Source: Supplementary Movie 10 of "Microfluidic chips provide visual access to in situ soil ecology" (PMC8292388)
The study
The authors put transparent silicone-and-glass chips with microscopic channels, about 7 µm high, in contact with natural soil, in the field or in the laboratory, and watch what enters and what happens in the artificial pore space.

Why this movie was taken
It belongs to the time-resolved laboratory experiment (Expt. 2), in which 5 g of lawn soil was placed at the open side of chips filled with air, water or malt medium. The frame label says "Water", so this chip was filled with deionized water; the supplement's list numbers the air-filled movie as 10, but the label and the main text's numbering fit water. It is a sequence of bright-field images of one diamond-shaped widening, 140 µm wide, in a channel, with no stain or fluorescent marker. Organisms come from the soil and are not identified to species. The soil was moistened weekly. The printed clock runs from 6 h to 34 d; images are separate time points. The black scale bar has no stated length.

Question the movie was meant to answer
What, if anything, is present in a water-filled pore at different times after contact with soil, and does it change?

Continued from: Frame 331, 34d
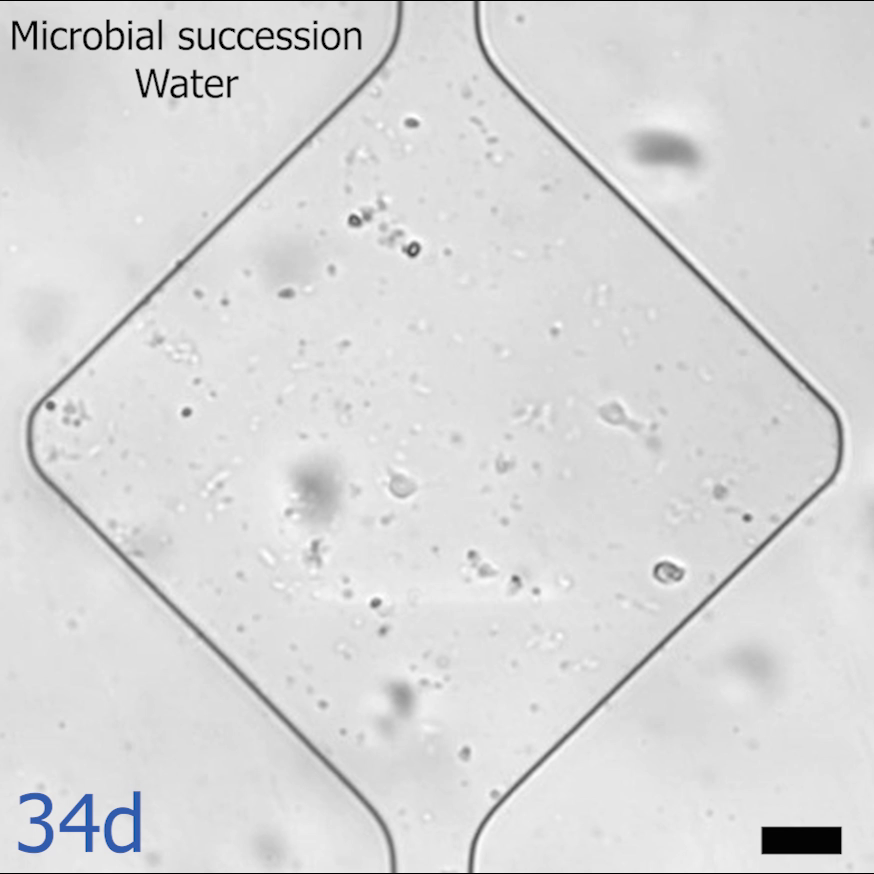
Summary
The pore works as an open, food-poor water pocket: cells and particles from the soil enter through narrow necks, some stick to its surfaces, and flow, swimming or grazing can remove them again. At 6 h it held only scattered bodies of a few micrometres, many probably deposits or fines. Through 28 h and 2 d single bodies arrived and left, while most small ones kept their places without forming microcolonies. By 5 d the largest early bodies had gone, and turnover continued through 12 d, when faint rods, probably attached bacteria, were recognizable. Between 12 and 15 d nearly everything was replaced, including bodies stuck since 6 h; loose clusters, an angular probable grain and an oval protist candidate came in, and by 22 d these had nearly all gone. The scatter and faint clumps of 22 d lasted better: several were still in place at 34 d, when rods lay in loose patches, probably an attached bacterial population growing slowly, beside two pale, smooth protist candidates. No hypha or continuous biofilm was seen. Exchange therefore dominated early, and modest colonization appeared late.

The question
Something is present at every time point, and it changes, so the movie answers the question partly. The 6 h and 28 h frames show sparse small bodies of uncertain nature; 8 d shows replacement of individual bodies; 15 d shows clusters and a possible protist; 34 d shows the most convincing bacteria and two more protist candidates. The change is in who is there and how they are grouped rather than in number: in the three sharpest views, bodies were about as numerous on 2 d as on 34 d and fewer on 15 d. Absence of recognizable hyphae is clear, though only for this pore and these times; in the malt-filled chip of the same experiment a hypha crossed the pore by 24 h and rods lay in patches by 28 h, which suggests that scarce food limits growth here. Identity, viability, motion and growth remain unproven, because the images are unstained stills hours to days apart and focus changes alter how many small bodies can be seen. Sizes rest on the stated 140 µm width; a related chip had 10 µm channels [PMC8163874], and if this neck is 10 µm they would be about a quarter smaller. One pore cannot establish a general succession.

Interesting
First, individual bodies differ greatly in residence time. One just below the upper neck stayed from 6 h to 34 d, unless it is a flaw in the chip, and several others held from 6 h to 12 d and then left together by 15 d, whereas most of the 15 d material left within a week. Adhesion probably decides what withstands ordinary flow, and a stronger pulse may have stripped the rest. I am confident of the turnover, less so of its cause. Tracer beads imaged during moistening and drying would test it.

Second, the oval at 15 d carries a clump of smaller bodies at one end. It could be a protist with captured bacteria, a colonized cyst or simply a floc. Confidence is low. Minutes of video, with DNA and viability stains, would distinguish these.

Third, the pale protist candidates at 34 d coincide with the clearest rod patches, as expected if grazers follow their prey. Confidence is low, since focus is also sharper than at 22 d and there is one pore. Fixed-focus counts in many pores, with and without a filter that admits bacteria but excludes protists, would test whether grazing limits the bacteria.

